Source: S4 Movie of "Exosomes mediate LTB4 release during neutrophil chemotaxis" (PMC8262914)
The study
The authors ask how neutrophils moving towards the bacterial-type attractant fMLP release a second attractant, the lipid LTB4, and whether vesicles inside and outside the cell are involved. They use human blood neutrophils and PLB-985, a human blood cell line that can be differentiated into neutrophil-like cells.

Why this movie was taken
It follows two tagged proteins in living, migrating cells. Differentiated PLB-985 cells co-express mCherry-5LO (red; 5-lipoxygenase, an enzyme of LTB4 synthesis) and CD63-GFP (green; a tetraspanin used as a marker of multivesicular bodies). Red and green overlap appears yellow. Cells migrate under agarose on a gelatin-coated coverslip in an fMLP gradient of about 50 pM/µm, filmed 700 µm from the attractant well. Single panel; one confocal slice 1.5 µm above the coverslip, every 10 s. The caption says 4 min; the printed clock runs from 00:00 to 03:30 (min:s). No scale bar is visible, and the gradient direction is not marked.

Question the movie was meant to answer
Where in a migrating cell are 5-LO and CD63, and how do their distributions compare over time?

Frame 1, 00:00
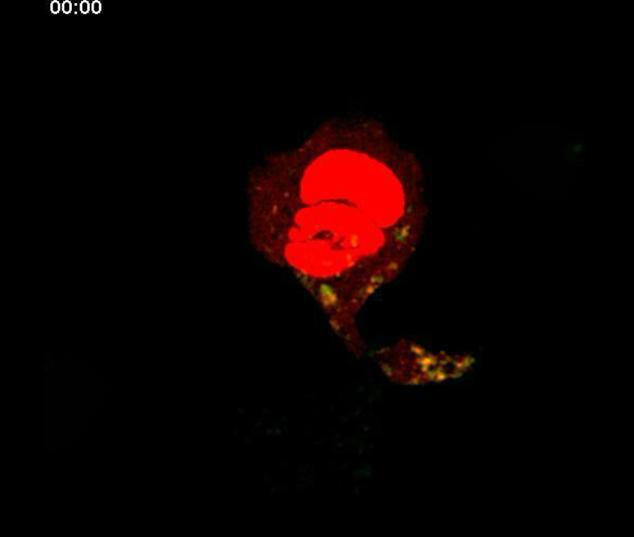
A neutrophil-like cell crawling toward fMLP can amplify that signal by making LTB4, which recruits more cells. 5-LO starts this synthesis by oxidising arachidonic acid, and work in other leukocytes places activated 5-LO at the nuclear envelope. CD63 marks multivesicular bodies, which release their internal vesicles as exosomes when they fuse with the plasma membrane. The experiment asks whether the enzyme and these compartments share a location as the cell moves, which would suggest a route for packaging LTB4 synthesis into vesicles.

The cell is already polarised, with a broad, thin lamella at the presumed front and a body narrowing to a tail behind; its direction of travel still has to be confirmed by movement. Most mCherry-5LO fills the lobed nucleus, so brightly that the display saturates and any enrichment at the envelope would be hidden. A weaker pool spreads through the cytoplasm. CD63 sits in puncta mainly behind and beside the nucleus, with few in the lamella, and many of these also carry 5-LO. The densest doubly labelled cluster lies in a piece beyond the tail tip. This is probably the uropod, joined to the body outside this optical slice, but a detached fragment or a second cell is possible.

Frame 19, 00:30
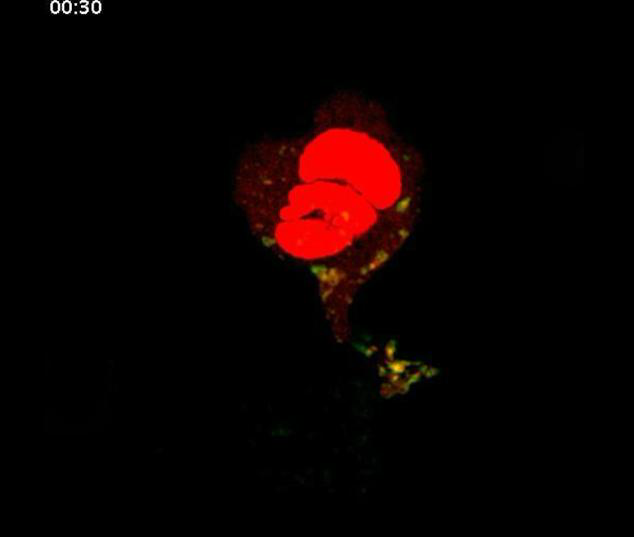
The cell is crawling with its lamella leading, which confirms the polarity inferred earlier: the front advances, the nucleus follows without much change in its lobes, and the tail tip draws up behind. The front splits into a narrow central lobe and a broader side lobe, probably separate sites of actin-driven protrusion.

Most doubly labelled compartments keep pace with the nucleus, so the bias towards the flanks and rear persists. One CD63-positive punctum, however, moves forward along the nucleus's flank about one and a half times as far as the nucleus itself, possibly by microtubule transport.

The piece behind the tail contracts and loses nearly half its 5-LO, chiefly the diffuse pool, while its total CD63 hardly changes and its 5-LO/CD63 puncta remain clustered. The steady CD63 argues against the whole piece leaving the slice. Soluble enzyme draining from a contracting uropod while membrane-associated enzyme stays behind fits better, though an enzyme-filled part could still have tilted out of focus. CD63 puncta with less 5-LO now lie in the gap to the tail tip, hinting at a connection without showing continuous cytoplasm. A dimmer, rounder CD63 body without 5-LO beside them may not belong to this cell. Release of vesicles cannot be concluded.

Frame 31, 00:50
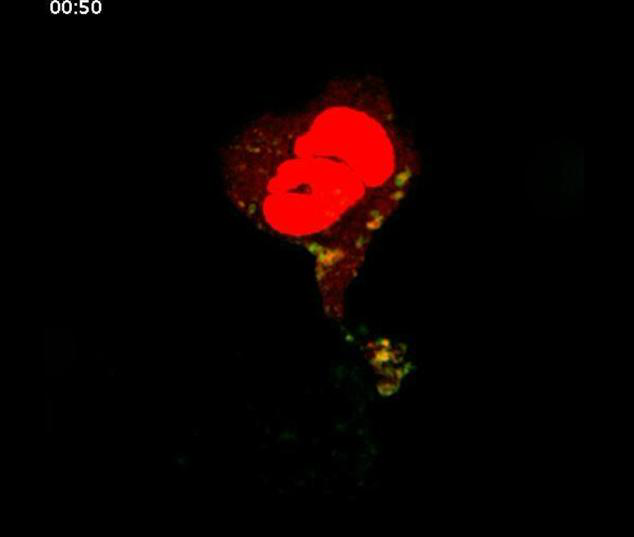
The cell advances as a coordinated unit: nucleus and tail tip move forward by about the same distance, so rear retraction keeps pace with the front. Its broad side lobe also spreads outward. Behind the tail, the 5-LO/CD63 cluster compacts as its lateral arm draws in, but it follows the cell only slightly and the gap widens. A very thin CD63-positive thread with a punctum now runs from the tail tip toward the cluster. This strengthens the case for a membrane tether, such as a retraction fibre, although cytoplasmic continuity and vesicle release remain unproven.

Several doubly labelled compartments along one flank now advance farther than the nucleus, some nearly twice as far, while the cluster at the tail neck just keeps pace with it. The earlier forward movement was therefore not limited to one punctum, but it is confined to the flank. Microtubule transport or cytoplasm squeezed forward by a contracting rear could drive it; the shared direction does not distinguish them. 5-LO and CD63 stay associated in many compartments as these move, which favours a shared carrier over chance overlap, though one optical slice cannot resolve membrane from lumen.

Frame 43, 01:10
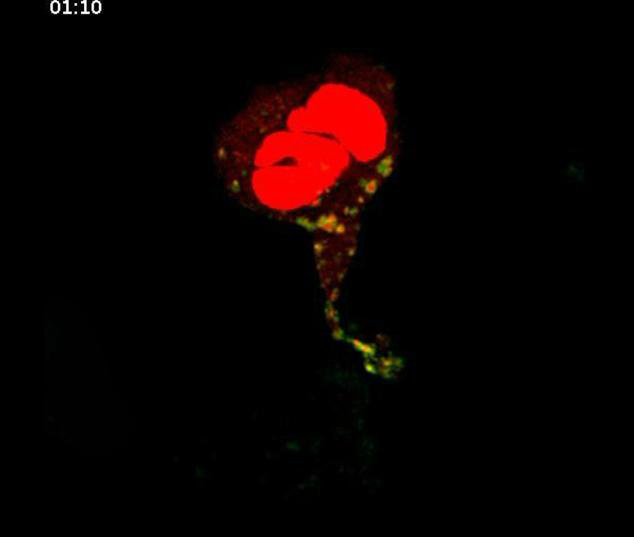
The cell is now drawing its rear into a narrow, beaded strand that links the tail to the trailing cluster. CD63 puncta, many with 5-LO, enter the former gap and then line up almost without a break. This makes a detached fragment or a second cell unlikely, although the strand may have partly settled into the slice. The cluster narrows, lengthens toward the tail, and its far end shifts forward. A uropod still stuck to the substrate while actomyosin pulls on it would probably look like this. Whether the compartments are being retrieved or left behind is still open.

At the front, the notch between the two lobes fills in, while the opposite flank draws inward. The neck cluster loosens into separate puncta and closes on the nucleus. Along the flank, the foremost compartment now lags while those behind catch up. Such unequal movement argues against one uniform cytoplasmic stream, though uneven flow or transport remains possible. 5-LO stays with many CD63 compartments throughout, but its share in the trailing cluster keeps falling, faster than in the compartments near the nucleus.

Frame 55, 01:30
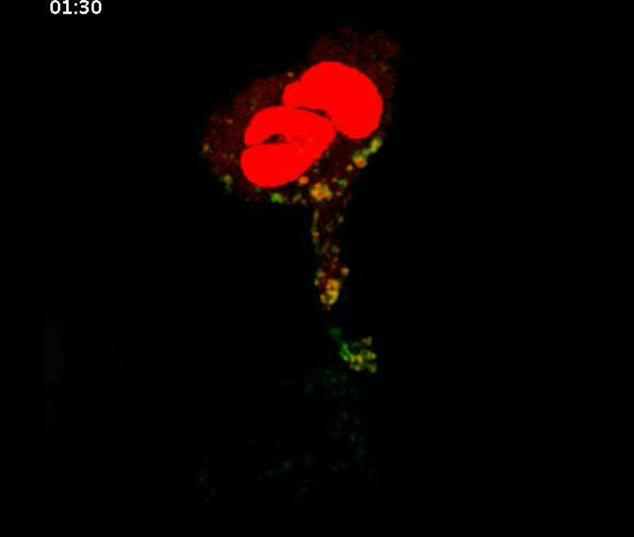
The cell is retracting its rear: the nucleus, tail tip and front all move ahead together, while the strand to the trailing cluster first thins to a CD63-dominated thread and then disappears from the slice. Compartments carrying both 5-LO and CD63 that were strung along the strand gather at the tail end, leaving it blunt and swollen. This suggests actomyosin contraction is reeling some of them in. The rest stays behind as a dimmer cluster that shifts sideways toward the cell's axis but hardly advances, and CD63 now exceeds 5-LO in it. The strand may have snapped or left the slice, so detachment is plausible but not shown. The round CD63 spot left in the gap is not a piece of strand: it lacks 5-LO and has been sliding along beside the tail on its own path. Faint CD63 puncta farther back could be deposited membrane, though their origin was not seen.

Around the nucleus, the neck cluster spreads along the rear edge while most flank compartments keep pace with the nucleus. A few show a 5-LO-rich centre edged by CD63, hinting at enzyme inside or at their membrane. One especially 5-LO-rich body, also CD63-positive, comes clear of the nucleus's rear edge, against which it had lain. Budding from the envelope would look like this, but so would a vesicle that had been hidden by the saturated nucleus.

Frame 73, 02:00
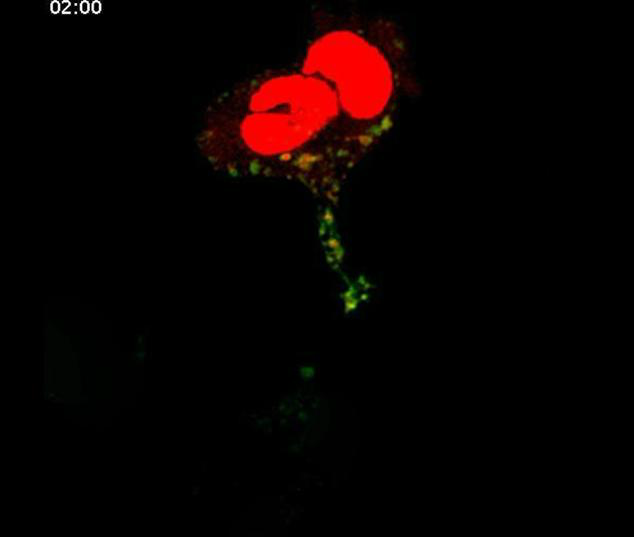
The cell is now reeling in its trailing cluster, probably because the uropod's grip on the substrate gave way. The cluster hardly moves at first, then speeds up and outpaces the nucleus about threefold, closing on the tail and compacting. A thin CD63-positive thread again joins the two, so the earlier loss of the strand was more likely a departure from the slice than a break.

The tail thins and loses much of its diffuse 5-LO, while the body's rear draws into a funnel. Doubly labelled puncta stay spread along the tail against stronger CD63 signal. Contraction may be squeezing soluble enzyme forward and leaving the membrane-associated pool, although the body's diffuse 5-LO also dims somewhat, so tilt out of the slice or bleaching could account for part. Compartments near the nucleus still carry both proteins and advance with it, and the 5-LO-rich body stays against the nucleus's rear edge.

The round CD63 body lacking visible 5-LO, which earlier lay between tail tip and cluster, parts from the cluster and drifts backward with the faint puncta behind. This argues against my earlier suggestion of membrane fixed to the substrate; loose material or another out-of-focus cell is possible.

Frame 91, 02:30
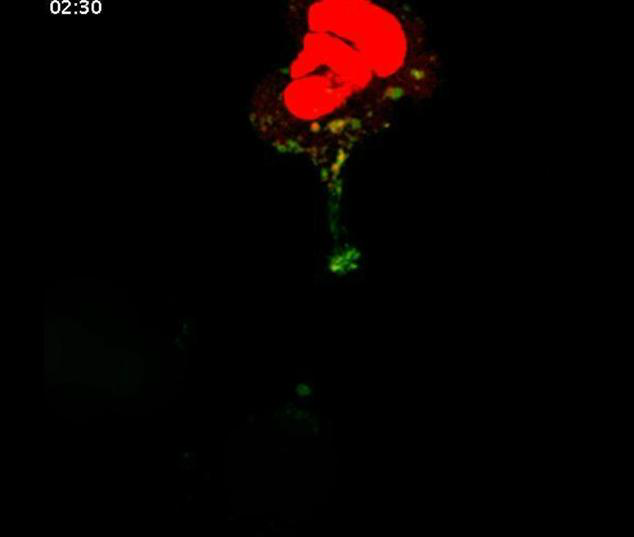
The cell pulls up its rear in a pulse and sorts its contents along the tail. The trailing cluster jumps forward in the first ten seconds, then slows to little more than half the nucleus's pace as the nucleus speeds up, so the distance between them ends almost where it began. My idea that the uropod's grip had simply given way now looks too simple; slip followed by renewed drag, probably from residual adhesion, fits better.

Puncta rich in both 5-LO and CD63 travel up the tail faster than the nucleus and collect at the neck. The outer tail they leave becomes dominated by CD63, as the cluster already was. Diffuse 5-LO in the body and the mix in compartments near the nucleus hardly change meanwhile, so bleaching of the whole cell does not explain the shift. Forward squeezing by actomyosin or transport could clear these compartments, leaving 5-LO-poor membrane behind, though local focus may contribute.

The cell also steers sideways: one flank withdraws as the opposite one extends, carrying doubly labelled compartments, and the nuclear lobes fold closer together. The faint CD63 material behind keeps moving independently within a dim rounded haze, favouring other out-of-focus cells.

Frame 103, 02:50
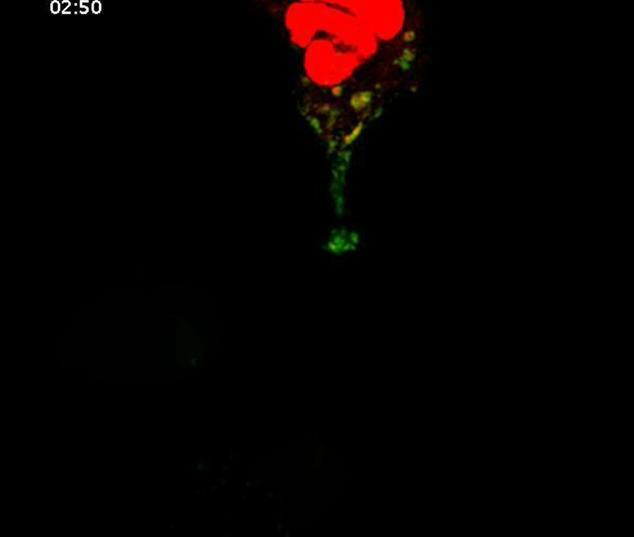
The cell is pulling its rear body into a cone behind the advancing nucleus, while its uropod lags and then follows. The flank that had begun to withdraw collapses toward the axis, and its CD63 compartments swing inward to line the cone's edge, as expected if actomyosin contracts the rear. The trailing cluster moves only about a third as far as the nucleus for ten seconds, then advances nearly as fast without recovering the lost distance, which supports stick-slip release of residual adhesion. Its CD63 link to the tail is nearly continuous, then shows a gap, but similar gaps have closed before, so this is not evidence of detachment.

The doubly labelled neck compartments, which had outrun the nucleus, now move about three-quarters as far as it. Two merge visually into a curved rod; fusion or close packing would look alike. The 5-LO-rich body drops back from the nucleus for ten seconds and then closes up again, so it stays near the nucleus without being rigidly fixed to it. The strand and cluster remain CD63-dominated, so the separation from 5-LO-rich compartments persists. The front is out of the field, so its protrusion can no longer be judged.

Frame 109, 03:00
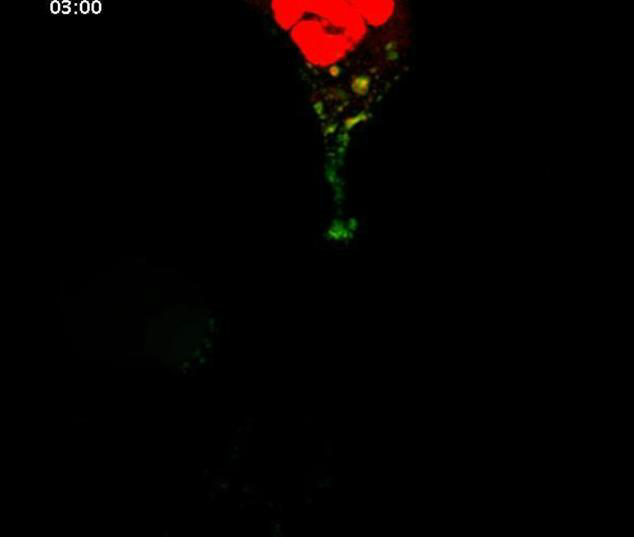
The cell's nucleus and body pull ahead of the uropod again, so rear retraction still meets drag. The trailing cluster advances only about two-thirds as far as the nucleus, and the strand between them lengthens slightly. CD63 signal now reaches the cluster almost without a break, so the gap in the last frame was not detachment. The strand also has a slight bend, so it is probably not a uniformly taut fibre.

The rear cone keeps narrowing as its flank draws in, with small CD63 puncta along the edge. The curved rod carrying both proteins swings crosswise at the neck, probably reshaped by this contraction, and still looks like one unit. Movement falls off toward the rear: the 5-LO-rich body and the large round doubly labelled compartment both advance about four-fifths as far as the nucleus, and the rod and cluster rather less. Such a gradient suggests that the whole rear is being stretched, not that one kind of compartment is coupled more tightly to the nucleus. Strand and cluster stay CD63-dominated.

Behind, several CD63 puncta appear along the rim of a dim rounded haze whose edge has shifted, strengthening the reading of another cell entering the slice over deposited membrane.

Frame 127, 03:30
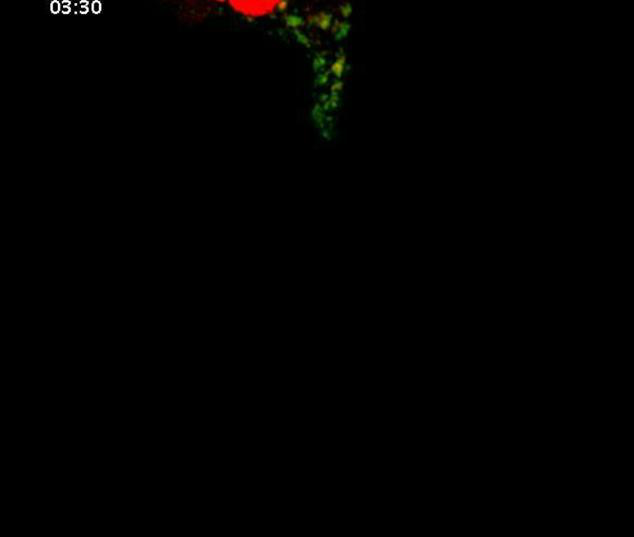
The cell tows its tail along, then the trailing cluster drops out of view. For twenty seconds nucleus, strand and cluster advance at about the same rate, so the drag has eased. In the last ten seconds the strand's puncta keep their pattern and move forward only as far as the neck does, but the cluster is gone. The CD63 left behind the neck is about three-quarters of what was there ten seconds before, roughly the strand's share, so the tail looks shorter without clear sign that the cluster was pulled into it. The cluster may have lifted or been drawn out of the slice, or it may have been shed; a very fast recoil is not excluded, but retrieval was not seen.

The crosswise rod at the neck appears to turn along the tail axis as the cone narrows. Compartments carrying both 5-LO and CD63 occupy the near part of the tail, and the share of 5-LO falls gradually toward a CD63-dominated tip. The nucleus shifts to one side, with the 5-LO-rich body still beside it and diffuse 5-LO spreading there, so the body is probably turning while the tail lags.

The faint CD63 material behind briefly brightens into a rounded patch. All faint material in the field then vanishes at once, so a change of focus or display is likelier than several cells leaving together.

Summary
A chemotaxing neutrophil pushes out an actin-driven front and contracts its rear. To relay the fMLP signal as LTB4, it needs 5-LO, which may be carried on CD63 compartments. Throughout the movie, most 5-LO in the slice fills the lobed nucleus, with a weaker diffuse pool in the cytoplasm, while CD63 compartments, many carrying 5-LO, lie at the flanks and rear. From 00:00 to 00:50 the front advances, but a doubly labelled cluster, probably the uropod, lags. A beaded strand links it to the tail by 01:10, leaves the slice around 01:30 and is visible again by 02:00. The cluster then follows in jumps, as residual adhesion would predict. It loses 5-LO relative to CD63 from the start, and CD63 exceeds 5-LO in it by 01:30. Between 02:00 and 02:50 the outer strand follows, while doubly labelled compartments gather at the neck. A 5-LO-rich body comes clear of the nucleus's rear edge by 01:30 and stays near the nucleus to the end. At 03:30 the cluster has disappeared while the strand has moved no farther than the neck, so whether the uropod was retrieved, shed or lost from the slice is open.

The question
The movie answers it partly. 5-LO is mainly nuclear and CD63 is punctate and biased to the rear, but a cytoplasmic fraction of 5-LO shares many CD63 compartments (00:00, 00:50) and moves with them, which favours a shared carrier over chance overlap. The overlap is not fixed: it falls steadily in the trailing cluster (00:00 to 03:20) and later in the outer tail (02:00 to 02:50), leaving a gradient from neck to tip (03:30). Nuclear saturation hides any enrichment at the envelope. One cell in one slice cannot separate membrane from lumen, and CD63 also marks azurophil granules in neutrophils (PMC4707292), so multivesicular bodies are not proven. Later work describes LTB4-making exosomes that arise from the nuclear envelope and are CD63-negative (PMC12922757), so CD63 overlap may not report the relevant carriers. Neither LTB4 synthesis nor exosome release is visible.

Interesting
1. The uropod loses 5-LO relative to CD63, about eightfold in its CD63 puncta from 00:00 to 03:20, against about a third in compartments near the nucleus. Enzyme could leave the membranes, or 5-LO-rich carriers could be moved forward. Bleaching of the whole cell explains only a small part; focus could contribute. Volume imaging with photoactivatable 5-LO and a cytosolic reference would separate these.

2. The uropod follows in jumps (01:40 to 02:10) with drag between them (02:10 to 03:00), suggesting stick-slip adhesion. I am fairly confident of the motion, less of the mechanism, and not at all of its fate at 03:30. Adhesion imaging, integrin blockade or myosin II inhibition should change the jumps. Volume imaging past the last frame would show whether the cluster is shed, and a CD63 reporter that brightens on fusion whether a stretched rear releases vesicles.

3. A few compartments show a 5-LO-rich centre edged by CD63 (01:30), and the 5-LO-rich body lies beside the nucleus for two minutes (01:30 to 03:30). Enzyme may enter vesicles, perhaps from the nuclear envelope. This is tentative: the body was first seen touching the nuclear edge, but saturation hides how it got there, so budding was not seen. Super-resolution or correlative electron microscopy with an envelope marker could test it.

